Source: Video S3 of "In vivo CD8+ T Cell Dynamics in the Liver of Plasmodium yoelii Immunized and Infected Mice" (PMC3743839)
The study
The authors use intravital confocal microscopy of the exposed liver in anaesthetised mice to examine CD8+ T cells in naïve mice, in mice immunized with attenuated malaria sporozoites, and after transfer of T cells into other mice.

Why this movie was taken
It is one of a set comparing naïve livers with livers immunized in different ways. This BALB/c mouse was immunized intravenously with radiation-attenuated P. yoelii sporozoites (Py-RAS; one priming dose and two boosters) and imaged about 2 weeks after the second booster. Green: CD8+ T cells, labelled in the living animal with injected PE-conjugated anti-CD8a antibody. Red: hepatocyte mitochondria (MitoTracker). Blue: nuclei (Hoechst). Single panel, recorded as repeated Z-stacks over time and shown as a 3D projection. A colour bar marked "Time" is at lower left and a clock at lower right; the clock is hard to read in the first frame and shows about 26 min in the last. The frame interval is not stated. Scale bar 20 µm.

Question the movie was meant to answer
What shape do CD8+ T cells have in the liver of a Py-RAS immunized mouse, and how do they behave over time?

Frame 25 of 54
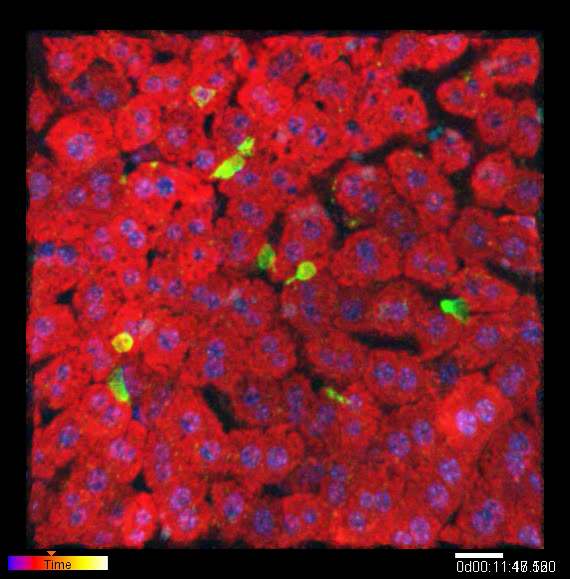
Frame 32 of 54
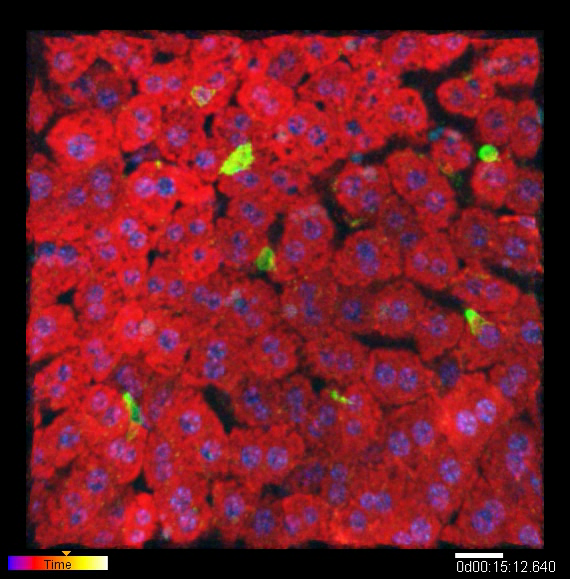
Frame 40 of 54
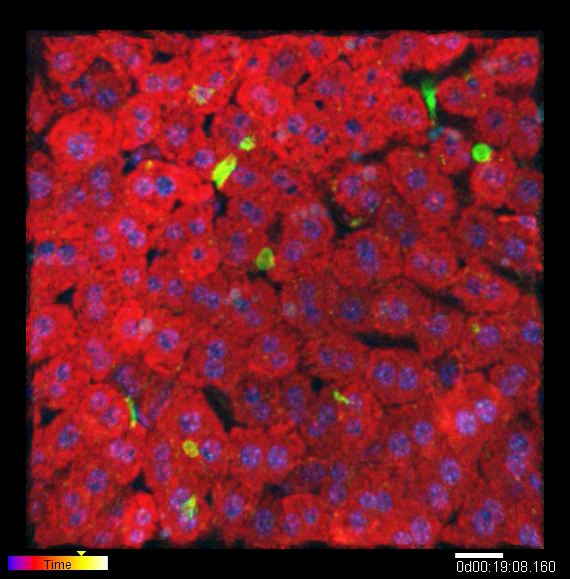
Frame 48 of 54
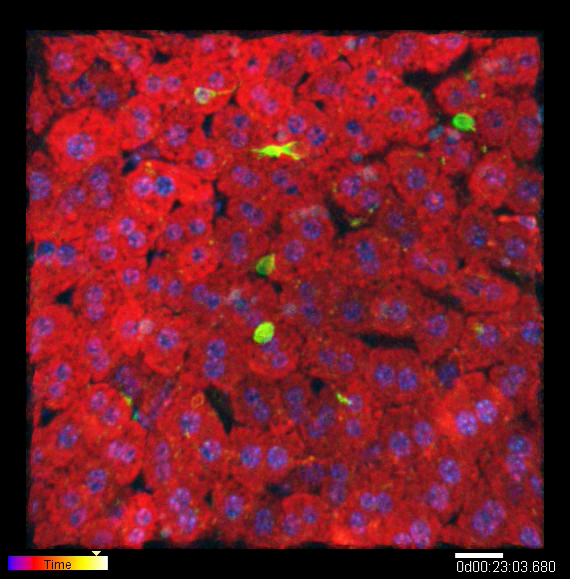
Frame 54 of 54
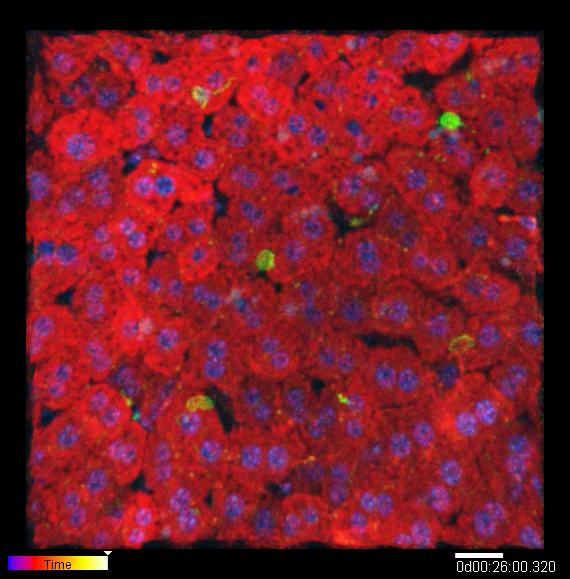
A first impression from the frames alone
Crawling T cells leave rows of CD8a-positive specks that persist for minutes. Seen: a tail thins to a beaded strand and leaves dots in line with it. The fast crawler's strand breaks into specks that remain for several minutes, and the departing pair leaves faint specks at 25:01. Repetition in separate cells makes chance debris unlikely. Known: neutrophils shed migrasomes and trails in other settings. Inference: crawling liver T cells may deposit uropod membrane with receptors attached. Antibody crosslinking could promote the shedding.

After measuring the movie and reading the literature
Some crawling liver T cells leave bits behind
In one movie of a vaccinated mouse's liver, three of the four antibody-labelled CD8 T cells or pairs followed closely left bright specks from their rear that lasted about 3 to 11 minutes, but whether this is normal shedding or caused by the labelling antibody was not tested.

The tests that would settle the cause could not be run: there is no antibody-free reporter T cell, membrane reporter or Kupffer marker in these movies. The one dye-labelled mover left no new deposit (0 of 1). What follows is about what is seen.

A crawling T cell must unstick its rear, the uropod. In this movie three of four closely followed departures left part of it behind. Stacks are 59 s apart and each is stored about twice. The tailed cell's tail thins to a beaded strand at frames 26-28, and four dots remain once it has gone. One site reads 23-34 before, 183-239 in passage and about 48-58 for some six minutes after; a neighbour lasts about eleven if nearest peaks are one object. The fast crawler draws a strand at 36-38 that breaks; one speck stays at 77-123 against a baseline of 27, for seven minutes after the break, to the end of the movie. A round cell leaves a dot for about five minutes and later loses its tail between 46 and 48. The pair's specks at 25:01 are gone a minute later. Three cells seen for one stack left nothing obvious.

Several results weaken the general claim. Of 38 new persistent specks, 33 were not behind a recent cell. The enrichment is 4.3-fold, but 3.4-fold when time is reversed, so it proves nothing. In S2, two of three crawlers left nothing, and the one broken tether ends in a body that may be another cell. The naive, very short and immobile-cell movies cannot test it.

Only antibody is seen; that the specks are membrane is inferred from the strands. The nearest known result is in the same vessels: Kupffer cells tear tail fragments from crawling iNKT cells coated with anti-CXCR3. Anti-CD8a-PE was injected here. I put antibody-assisted tearing at 45% and ordinary shedding at 35%; the movies do not separate them. "Migrasome" is unsupported.

The paper mentions a trailing uropod but no deposits; Figs 2 and 3, which show this experiment, do not mark them. What is left as new is a small one: a similar event in vaccine-induced CD8 T cells, in three cells of one movie. Deciding test: genetically labelled CD8 T cells with no antibody, against intact and Fc-silent anti-CD8a, with Kupffer cells labelled.

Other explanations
1. Ordinary tail shedding or retraction fibres, with or without migrasome-like beads, antibody not needed: about 35%. For: strands bead before breaking in two cells. Against: no marker; S6 0 of 1 and S2 2 of 3 movers leave nothing.
2. Antibody clusters or label transferred to the wall without membrane: about 8%. For: only antibody is visualised. Against: continuous strand breaking into beads.
3. Thin tail still attached but below detection: about 4% for the three cells; likely for the pair.
4. Granules or autofluorescence: about 3% for the three cells, since baseline was flat before a step; it is the likely source of most of the 33 off-path specks and may explain the northern specks of the fast crawler.
5. Other or mixed: about 5%. A process of another CD8a-positive cell is a real possibility for the S2 stump.

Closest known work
Nearest, opened in passages: PMC5585239. Crawling iNKT cells in mouse liver sinusoids leave GFP-positive fragments from the tail within minutes of an anti-CXCR3 antibody; Kupffer cells and FcgammaRII/III needed; none with isotype control. Same: liver sinusoids, crawling lymphocyte, bound antibody, tail fragments left. Different: iNKT cells, another antibody, cell reporter and Kupffer marker present, cells depleted. Left as new here: only that vaccine-induced CD8 T cells under anti-CD8a-PE labelling do something similar, in three cells of one movie.
Not opened, from listings: PMC5674152 and PMC11473597 (migrasomes on retraction fibres of migrating cells); PMC13694715 and PMC10431918 (uropod detachment in leukocyte extravasation); PMC7527534 (live liver imaging review).
Neutrophil trails and uropod vesicles in extravasation are remembered only; the searches did not return those papers.

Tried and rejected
Bright-spot count per stack stayed about 60-110, dominated by granules and nuclear texture. A detector against all area ever covered by cells gave 35 sites, most off-path. Requiring recent passage gave 5 of 38, but the reversed control has nearly the same fold excess, so I do not use it as proof. The S6 spot was rejected since it is there in frame 1. The S2 spot that brightens from frame 3 to 15 was rejected as off the path of the crawlers in view. The claim for the pair was rejected for lack of persistence.

